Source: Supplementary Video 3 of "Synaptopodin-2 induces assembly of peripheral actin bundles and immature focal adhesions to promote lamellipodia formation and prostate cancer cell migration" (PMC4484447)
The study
The authors express synaptopodin-2 (Synpo2), an actin-binding protein, in PC3 human prostate cancer cells, which have very low levels of their own, and test how it affects actin, focal adhesions and cell migration after serum stimulation.

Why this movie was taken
It follows Synpo2 and actin together in living cells. PC3 cells stably expressing Lifeact-RFP (labels F-actin) were transfected with GFP-tagged Synpo2, serum-starved overnight, then stimulated with 10% serum and imaged by spinning disk confocal fluorescence microscopy (40x). Left panel: GFP channel (Synpo2), in grey. Middle panel: RFP channel (actin), in grey. Right panel: merge, Synpo2 green and actin red. All three show the same field. The bottom cell, visible in the middle and right panels, has no detectable Synpo2 and serves as a comparison. One frame per minute; the printed clock runs from 00:00:00 to 00:49:00 (h:min:s). The delay between serum addition and the first frame is not stated. Scale bar 10 µm.

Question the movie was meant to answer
How do Synpo2 and F-actin structures behave over time after serum stimulation, and does actin behave differently in a cell with Synpo2 and one without detectable Synpo2?

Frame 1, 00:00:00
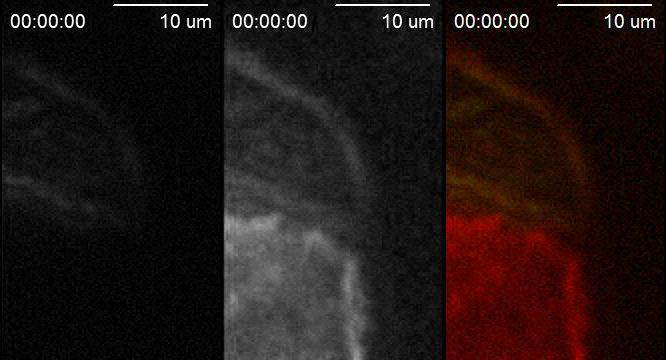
Two neighbouring PC3 cells are poised to rebuild their actin cytoskeleton. Serum starvation normally lowers signalling through Rho-family GTPases. In other cells, returning serum (LPA, growth factors) activates Rac, whose Arp2/3-driven branched actin pushes out lamellipodia, and RhoA, which drives formins and myosin II to build contractile bundles anchored at focal adhesions. Synpo2 binds F-actin and partners such as α-actinin and filamin, so it could stabilise or help assemble bundles. The movie asks where it sits as actin reorganises, and whether actin behaves differently without it.

The upper cell carries Synpo2, still faint, along its smooth, convex outer margin and in a band near its border with the neighbour, with weaker strands between. Lifeact follows the same margin and band, so Synpo2 is already on F-actin at the cell periphery, although no well-ordered stress fibres are resolved. The lower cell has no detectable Synpo2; its actin forms a strong band along the free edge and a ragged rim facing the upper cell, over a diffuse interior. Its stronger Lifeact signal may simply reflect more reporter, so it does not prove more F-actin. Serum may already have begun acting, so this is not necessarily a true resting state.

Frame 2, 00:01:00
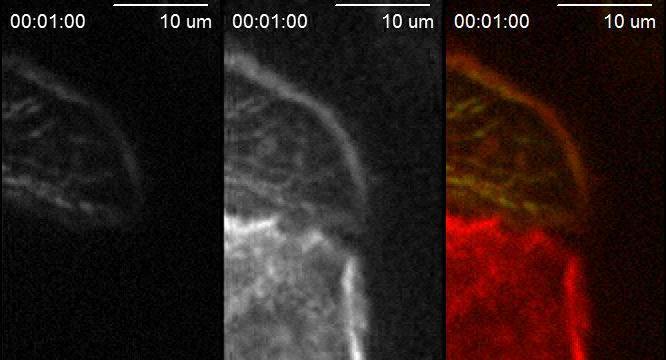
Neither cell has clearly moved its edge, but the Synpo2 cell now shows how its actin is organised. Synpo2 picks out short, roughly aligned segments in the interior and a beaded band near the neighbour, and Lifeact shows weaker strands along many of the same paths. Both channels and both cells sharpened together within a minute, so a focus shift is the likeliest cause, and I would not read this as serum-driven assembly. The blurred first frame probably hid these short bundles.

Synpo2 is not simply proportional to actin: relative to Lifeact it is richer on the inner strands than along the smooth outer arc. That would fit a preference for cross-linked, perhaps α-actinin-containing bundles, and the beading could reflect such repeating units, though neither partner is labelled here.

The cell without detectable Synpo2 has strong edge bundles but a patchy, mesh-like interior, with no comparable set of short segments resolved. Its brighter diffuse Lifeact could mask fine ones.

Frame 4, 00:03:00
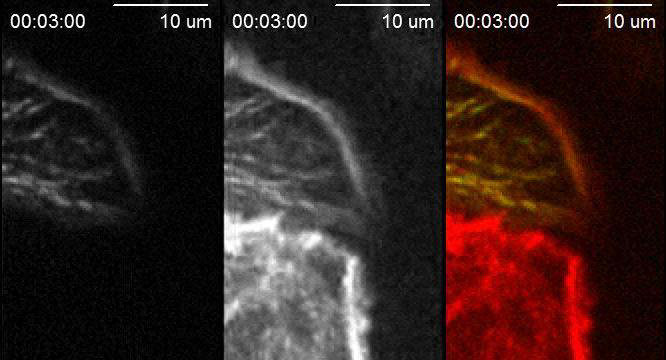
The Synpo2 cell now resolves a more continuous set of actin bundles, and its outer arc begins to shift inward. Near the neighbour, the short segments join into several nearly parallel strands, and Synpo2 and Lifeact share most of these paths. Serum-driven RhoA activity could be assembling and tensing them through formins and myosin II, with Synpo2 on the bundles as they align. However, both channels and both cells also grew brighter and crisper, so improving focus still explains part of this gain. Along its upper part the arc bundle moves about 0.5 µm toward the interior in two minutes, in both channels. Contraction pulling the arc inward would fit, although the cell as a whole has not clearly retracted or advanced.

The cell without detectable Synpo2 is remodelling differently. Its interior mesh becomes clumpier, with a darker patch behind the corner, and small lobes of actin stand out more clearly beyond its free-edge bundle. These could be ruffles or small blebs; their identity isn't resolved. It still shows no comparable parallel interior array, but one cell of each kind cannot establish that Synpo2 is the cause.

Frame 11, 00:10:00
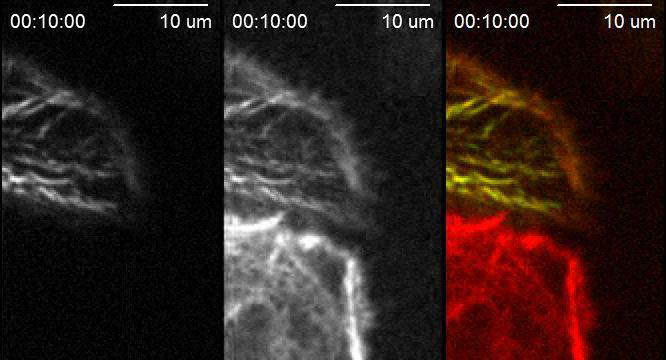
The Synpo2 cell carries its peripheral actin arc inward and feeds it toward the interior bundles. The upper part of the arc leaves the margin and moves about 2 µm inward at roughly 0.3 µm/min, with Synpo2 and Lifeact travelling together, while its far end stays joined to the outer arc. The cell edge does not follow, and a fuzzy actin fringe remains there, so this is inward (retrograde) flow of actin rather than retraction. Myosin II contraction commonly drives such arc flow [PMC4714978], though myosin is not labelled here. The oblique and middle strands also creep inward, more slowly.

The inner strands become longer and more continuous, especially near the neighbour. Synpo2 on them rises by about 60% and Lifeact by about 20%, while Lifeact in the comparison cell's interior falls. Synpo2 could be loading onto existing filaments, but bleaching could equally hide a matching gain in F-actin.

The cell without detectable Synpo2 shows no comparable flow: its free-edge bundle stays put. Its rim facing the neighbour smooths into a concave arc, as contractile edges between anchors often do, and thin strands run inward from it. So it can build bundles, but the interior stays mostly mesh-like.

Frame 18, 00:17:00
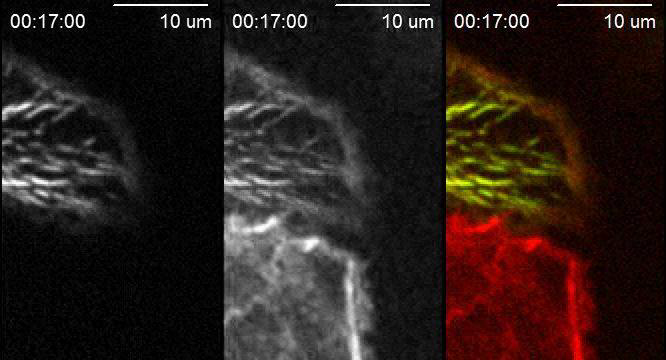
The Synpo2 cell delivers peripheral actin into an interior that is filling with short, thick, staggered bundles. The arc that left the upper margin joins the oblique bars by about 13–14 minutes, and thinner Synpo2-bearing bundles follow it from the same margin at about 0.1–0.2 µm/min. Once in the array they slow to 0.1 µm/min or less, perhaps because cross-linking or adhesion resists the flow. In other cells, arcs fuse as they flow inward and build thicker bundles [PMC4714978]; the same may be happening here. The dense array is clear by about 14 minutes and reaches close to the outer arc. Synpo2 brightens on it while the matching Lifeact barely changes. Because Lifeact falls in the comparison cell, this steady signal could conceal a gain in F-actin. The long strand near the neighbour breaks into overlapping segments; myosin-driven sliding or local severing could do this.

The cell without detectable Synpo2 builds no comparable array. Its free-edge bundle thins and dims in place, with a fainter actin strand or fringe about 1 µm outside it. The concave rim holds until about 15 minutes, then becomes wavy and broken; loss of local tension or anchorage could explain it. Its interior strands rearrange within a diffuse mesh without obvious inward movement.

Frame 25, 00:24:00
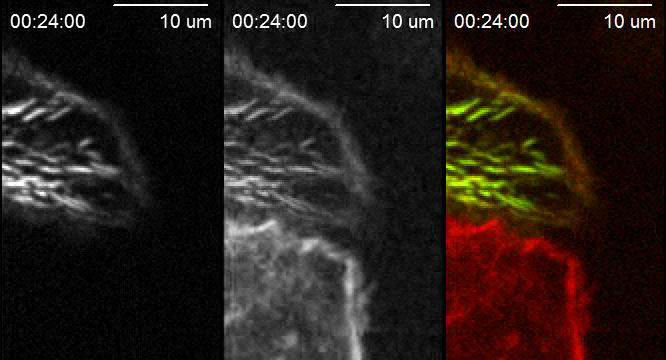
The Synpo2 cell is consolidating its bundles while the whole array flows inward. Individual segments can be followed from minute to minute, and those in the oblique and middle groups move away from the margin at about 0.07–0.09 µm/min, with Synpo2 and Lifeact in step; the group nearest the neighbour moves more slowly. So these structures are durable but not fixed in place. Meanwhile the crowded array resolves into fewer, thicker, better separated bars, with clearer gaps between. Thin strands probably merge or are lost while cross-linked ones persist. Lifeact on the bars holds steady as the comparison cell dims, so weak Lifeact need not mean little F-actin. Thin bundles keep leaving the upper margin toward the oblique bars, and the cell edge still stays where it was. The outer arc becomes narrower and smoother by 24 minutes, with Synpo2 faint but traceable along it, so filaments moving inward are probably replaced at the margin.

In the cell without detectable Synpo2, the strands branching inward from the rim fade into diffuse mesh by about 22–24 minutes, and the rim's bright patches weaken. The free-edge bundle persists in place and no inward flow is evident, although bright diffuse Lifeact and bleaching limit what can be followed there.

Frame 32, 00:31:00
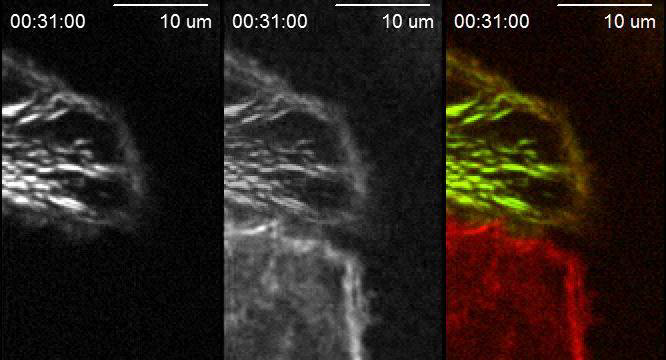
The Synpo2 cell keeps its bars intact while the array as a whole moves inward. The oblique and middle bars advance about 0.6 µm in these seven minutes (0.08–0.09 µm/min), with Synpo2 and Lifeact together, and the group near the neighbour moves more slowly. The longest middle bundle keeps its outer tip close to the arc even as its marked segments slide inward, so it probably gains filaments at that end. From about 26 minutes the oblique set meets the arc at a bright Synpo2 junction, where the margin looks angular by 31 minutes; pulling by myosin II through such junctions could bend the margin. Further thin bundles leave the upper margin there and flow inward. Synpo2 rises modestly along the arc, though part of this gain reflects a brightening shared by both channels around 25–27 minutes. The outer edge makes no net advance.

In the cell without detectable Synpo2, the free-edge bundle and the strand outside it become sharply separated, about 1 µm apart, by 30–31 minutes, probably as the loose outer fringe condenses into a second bundle. An interior strand below the rim reappears in the same place as before, so it recurs without travelling inward. The corner rim weakens.

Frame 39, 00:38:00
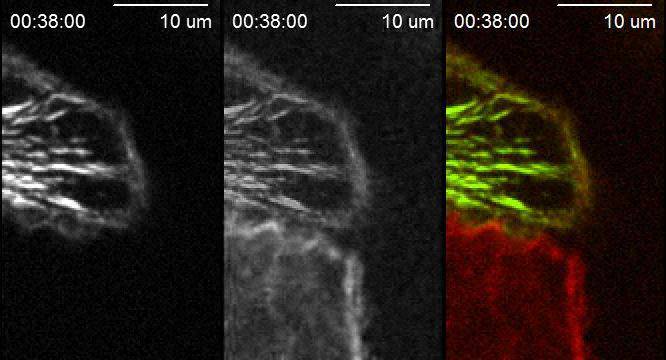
The Synpo2 cell keeps its interior bundles flowing slowly inward while Synpo2 lines a nearly continuous peripheral actin frame. The middle bars move at about 0.08 µm/min and the others at about 0.05 µm/min, still carrying Synpo2 and actin together. The small hooked segments above the middle bundle drift inward and become straighter and more parallel, which would fit alignment under tension or loss of poorly anchored filaments. From about 33 minutes Synpo2 and Lifeact strengthen around the lower corner, joining the outer arc to the border facing the neighbour; by 38 minutes Synpo2 also lines the arc more clearly and outlines small lobes along that border. Synpo2 is therefore not confined to straight bundles. The lobes could be small protrusions or cortex bowing between anchors. The free margin makes no net advance, so assembly there probably balances the inward flow.

In the cell without detectable Synpo2, the two free-edge strands remain separate and in place. Its dimming interior keeps a diffuse mesh and a faint strand running inward from the rim, in about the same position throughout, so no inward flow is evident. Bleaching probably contributes to the dimming.

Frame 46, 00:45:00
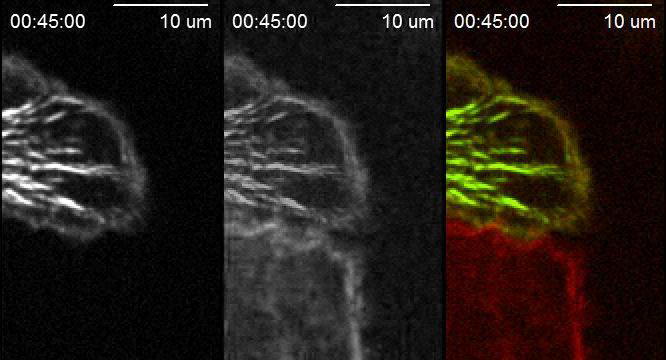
The Synpo2 cell keeps its bundle network moving inward and remodels where the bundles end. The middle bars flow fastest, at about 0.1 µm/min, while the oblique bars slow and the bars near the neighbour almost stop. The middle bundle reaches the arc at about 40–42 minutes, where the margin bulges slightly before smoothing; its bright tip then begins to withdraw, as if filament addition no longer kept pace with the flow. From about 42 minutes, Synpo2-rich segments extend the lowest bar toward the lower corner, while the corner's actin band becomes more diffuse. Filaments may be shifting from the rim into the bundle, or new ones may be assembling at its tip.

By 45 minutes the upper margin bows outward beside the junction with the oblique bars, leaving a notch there. The junction may hold the cortex while the neighbouring edge protrudes, but no adhesion marker is present. A broad lobe also persists along the cell border, so local protrusion continues beside the flowing interior.

In the cell without detectable Synpo2, an inward strand visible until about 40 minutes disperses into mesh without having travelled inward, and the facing rim weakens while the free-edge bundle persists in place. Bleaching remains a caveat.

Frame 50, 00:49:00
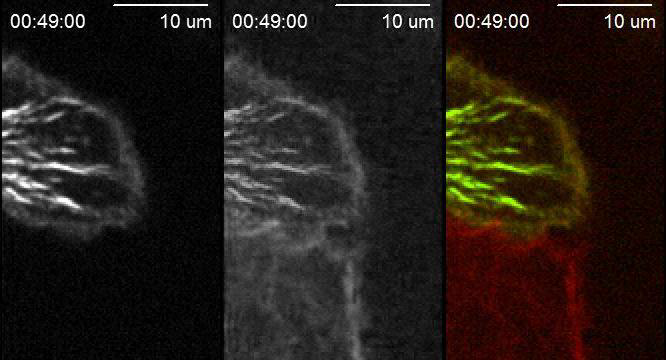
The Synpo2 cell ends the movie with its bundles intact and still moving inward. The middle bars continue at about 0.06–0.08 µm/min, and the middle bundle's bright tip now stands clear of the arc, so its outer end is no longer being replenished as fast as it flows. The thin extension of the lowest bar toward the corner fades by 48–49 minutes, so that link was temporary. The notch beside the oblique bars fills in from about 47 minutes, as cortex there probably spreads outward, which weakens my suggestion of a firm anchor. Synpo2 and Lifeact become fainter along the arc and border lobe, which could mean looser actin there, although both channels dim overall.

In the cell without detectable Synpo2, thin curved strands cross the mesh at 47–48 minutes and then blur, while the corner rim bows away from its neighbour around a small gap and the free-edge bundle thins in place.

Across the movie, Synpo2 travels with long-lived actin bundles that move inward from the periphery, some by 2–4 µm, while the margin stays put. The comparison cell shows neither such bundles nor obvious inward flow. That fits Synpo2 building or stabilising bundles that the flow can carry, but one pair of cells cannot prove causation.

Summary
A PC3 cell expressing Synpo2 moves Synpo2 and F-actin together from its periphery inward, while building a lasting network of interior bundles. At 0–3 min they share the outer arc and thin inner strands, though improving focus explains part of their sharpening. At 3–14 min the upper arc leaves the margin, moves about 3 µm inward at 0.2–0.3 µm/min and joins the oblique bundles; thinner bundles follow it later. By 17 min the interior holds a dense array of short, staggered bundles, which resolves by 24 min into thicker, separated bars. These persist to 49 min but keep flowing inward, mostly at 0.05–0.1 µm/min, while the outer margin makes no net advance or retreat. From 26–38 min Synpo2 also strengthens along the arc and lower corner, and bundle tips and border lobes keep remodelling.

The neighbour without detectable Synpo2 keeps its free-edge bundle in place, with a second strand about 1 µm outside it, and faint strands come and go in a diffuse mesh without obvious inward flow. Assembly at the margin and myosin II contraction probably drive the flow, with Synpo2 cross-linking the bundles it carries, but none of these steps is measured here.

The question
The movie answers the first part fairly clearly: Synpo2 accumulates on F-actin bundles (10 and 17 min) that consolidate (24 min), persist (38 and 49 min) and travel inward with their actin throughout (best seen by following single segments from 14 to 49 min, which move about 2–4 µm). Serum's role is unproven, because the movie has no unstimulated control and the true starting state is not shown.

The second part is answered only partly. The actin does behave differently: the cell without detectable Synpo2 shows neither a comparable interior array nor obvious inward flow. Its bright diffuse Lifeact could hide slow movement of faint structures, and one pair of cells cannot establish the cause.

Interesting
1. Actin moves fastest just inside the margin (0.2–0.3 µm/min for the first arc) and slows in the bars (0.05–0.1 µm/min). Cross-linking by Synpo2 or attachment to adhesions may brake the flow. I am confident of the speeds, not of the cause. Image Synpo2, paxillin and myosin II together, and test blebbistatin and Arp2/3 inhibition.

2. From 3 to 45 min Synpo2 on the bundles rises about 2.6-fold and Lifeact about 1.2-fold, but Lifeact in the comparison cell falls by about 60%. Synpo2 may load onto existing filaments, or bleaching may hide an equal rise in F-actin. I am confident of the changing ratio, not of its cause. Use a bleaching control, a second actin label, and FRAP of Synpo2.

3. The bundles are short and staggered rather than long continuous fibres, and one long strand breaks into overlapping segments by 17 min. Synpo2 directly bundles actin filaments [PMC10778272], so it may favour locally cross-linked units that flow as pieces. I am moderately sure of the pattern, less of its meaning. Image α-actinin and myosin II at higher resolution in cells with different Synpo2 levels.

